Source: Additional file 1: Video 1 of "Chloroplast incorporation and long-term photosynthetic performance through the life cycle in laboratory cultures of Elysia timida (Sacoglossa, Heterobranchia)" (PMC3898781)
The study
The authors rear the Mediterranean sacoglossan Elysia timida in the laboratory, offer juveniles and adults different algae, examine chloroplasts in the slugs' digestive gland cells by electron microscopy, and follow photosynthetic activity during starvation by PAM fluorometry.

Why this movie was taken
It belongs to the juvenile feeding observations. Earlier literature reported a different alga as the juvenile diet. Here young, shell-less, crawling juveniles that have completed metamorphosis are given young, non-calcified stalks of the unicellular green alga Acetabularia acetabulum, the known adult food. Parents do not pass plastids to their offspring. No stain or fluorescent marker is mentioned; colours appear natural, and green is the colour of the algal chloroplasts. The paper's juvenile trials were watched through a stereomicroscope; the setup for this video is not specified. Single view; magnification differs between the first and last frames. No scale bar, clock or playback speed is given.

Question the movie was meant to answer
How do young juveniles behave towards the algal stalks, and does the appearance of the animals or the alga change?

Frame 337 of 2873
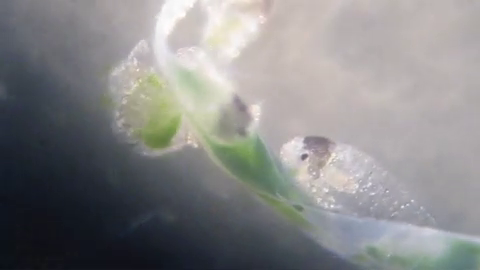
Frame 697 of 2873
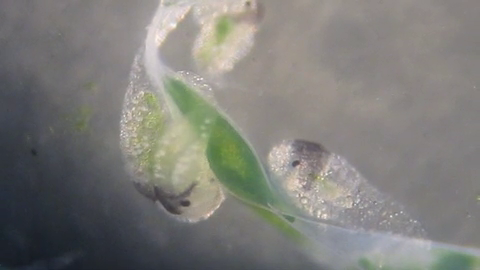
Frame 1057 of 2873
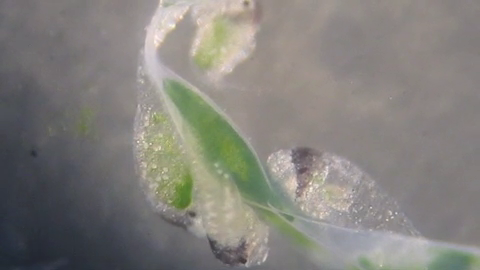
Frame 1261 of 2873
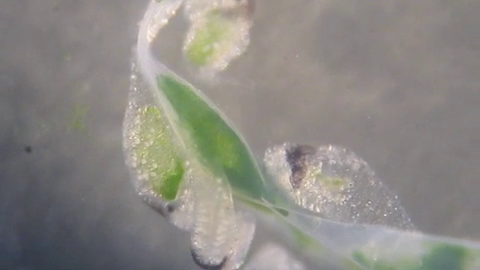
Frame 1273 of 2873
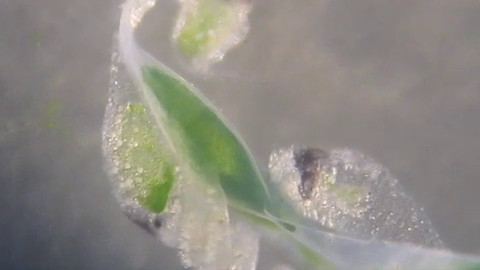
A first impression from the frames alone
Initially colourless juvenile fills in two phases separated by a long pause. Seen: no green in the gut to frame 325. A yellowish-green strand appears, then a compact spot by about 492. From about 697 to 1825 only a faint streak or patch remains. A dense pocket then grows through 1967, 2049, 2131 and 2185 and is much larger and two-lobed by 2541-2587. The animal stays at the same place throughout. Inference: a short first draw is followed by a delay and then sustained feeding. The delay could be handling or digestion of the first meal, repeated failed piercing, or waiting for cytoplasm to reach the puncture. A true time course from empty to full in one identified juvenile is the strongest evidence of uptake in this movie. The pause is not explained by the background.

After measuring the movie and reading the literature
Baby sea slug loses green before filling up
In one filmed see-through baby sea slug, a little green algal material went in, a green wisp then left its body just behind the head and drifted off, its gut stayed almost clear for about half the film, and only then did it fill steadily with green.

The tests that would settle the cause could not be run: the anus is not resolved, the mouth is hidden, there is no fluorescence channel, no frame rate and no second movie. What follows concerns one juvenile Elysia timida, the only one (1 of 1) that can be followed from colourless to green.

Its two-phase filling is in the pixels. After tracking the head pigment, gut green relative to its own body is zero in frames 1-251, peaks slightly at 467-500, falls by about 40% and stays low to about 1800, then rises to 11-30 times the pause level by 2180-2220, the factor depending on which part of the pause is used. A line bent at frame 1870 fits far better than a straight one. Lamp and zoom changes fall elsewhere, and the contrast survives when only eye-visible poses are compared, so body roll does not make it. A neighbour hides the gut at 2251-2440; those values are set aside.

The reading of a first draw followed by waiting is incomplete. Green is seen near the mouth at 336 and a yellow-green strand lies along the rear edge of the head pigment by 341, before the gut spot appears. A green spot sits at the dorsal margin through 436-496, leaves the outline at 501 and drifts off to the frame's edge by 591. The body contracts at the same time and the gut spot shrinks and shifts forward. Small green pulses later pass behind the pigment near 1381-1396, 1431-1451 and about 1781-1801.

The position suits the anus of Elysia, so voiding part of the first draw is my leading reading, at about 45%. Against it, the strand precedes the gut spot, the animal seems to show its left side, and a fixed box over the strand did not brighten before release. Cytoplasm spilled at the wound and shed from the skin is the main rival. A stray fleck is less likely but another does drift through at 696-741. Failed piercing or waiting in the middle stretch stays open; the rhythm test was inconclusive. If playback is near real time, as smooth lamp and zoom changes suggest, the 'long pause' is under a minute.

The source paper, the nearest known result, reports that juveniles turn green and the gland's lobes fill; I found no time course, pause or loss. Other papers consulted work over hours to weeks. What is left as new is the order of events in one meal of one animal.

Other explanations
1. External spill: cytoplasm leaking at the wound is carried over the skin to the neck and shed; the gut spot is a separate intake. For: strand precedes gut spot; green at the mouth at f336. Against: part of the green appears beneath the pigment (f356-376). About 35%. No test run separates it from voiding.
2. Regurgitation: the bolus moves forward as the body contracts. Against for the wisp: it leaves dorsally behind the head. About 10%.
3. Drifting fleck that stuck to or crossed the animal: about 10%. Against: the spot sat on the margin for about 60 frames and no arrival was detected. For: another fleck drifts through at f696-741.
4. Roll, focus, lamp or zoom makes the pause: below 5%.
5. Handling delay, failed piercing or waiting for cytoplasm (first reader): open for f700-1800; the small pulses argue against complete idleness.
6. Dispersal of the first bolus into gut lobes: may explain part of the fading; not tested.

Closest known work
Nearest: PMC3898781 (the source, opened): same event, transparent juvenile turning green and bilobed gland filling; left as new is the order within one meal (small intake, fragment lost, low plateau, sustained filling), in one animal. PMC5636068 (opening and keyword passages): juvenile E. timida, plastid loss over days of starvation and 2 h refeeding; no within-meal course in what I read; no match for faeces/anus words. PMC4020867 (keyword passages): juvenile E. chlorotica, plastids in cells within 24 h of feeding, lumen mostly free of debris. PMC12837971 (keyword passages): E. crispata juveniles feed at once and swiftly turn green. PMC9185520 (opened): one albino E. crispata juvenile without plastids. Searches for faeces, transit and handling gave nothing closer. Passing algal remains is, to my knowledge, ordinary in feeding sacoglossans, but I have no opened paper for it.

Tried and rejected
Light-smoothed fleck detection in open water gave mostly noise; heavier smoothing isolated coherent tracks. Mouth pumping: spectra and autocorrelation peaked at differing periods, often shared with the trunk, so no claim on pumping. Stalk green area is dominated by overlap and zoom, so emptying of the alga could not be matched to filling. The fixed strand box failed to show the strand gathering before release, a result against that step that I set beside the viewed frames. Repeated frames: none found among kept frames.

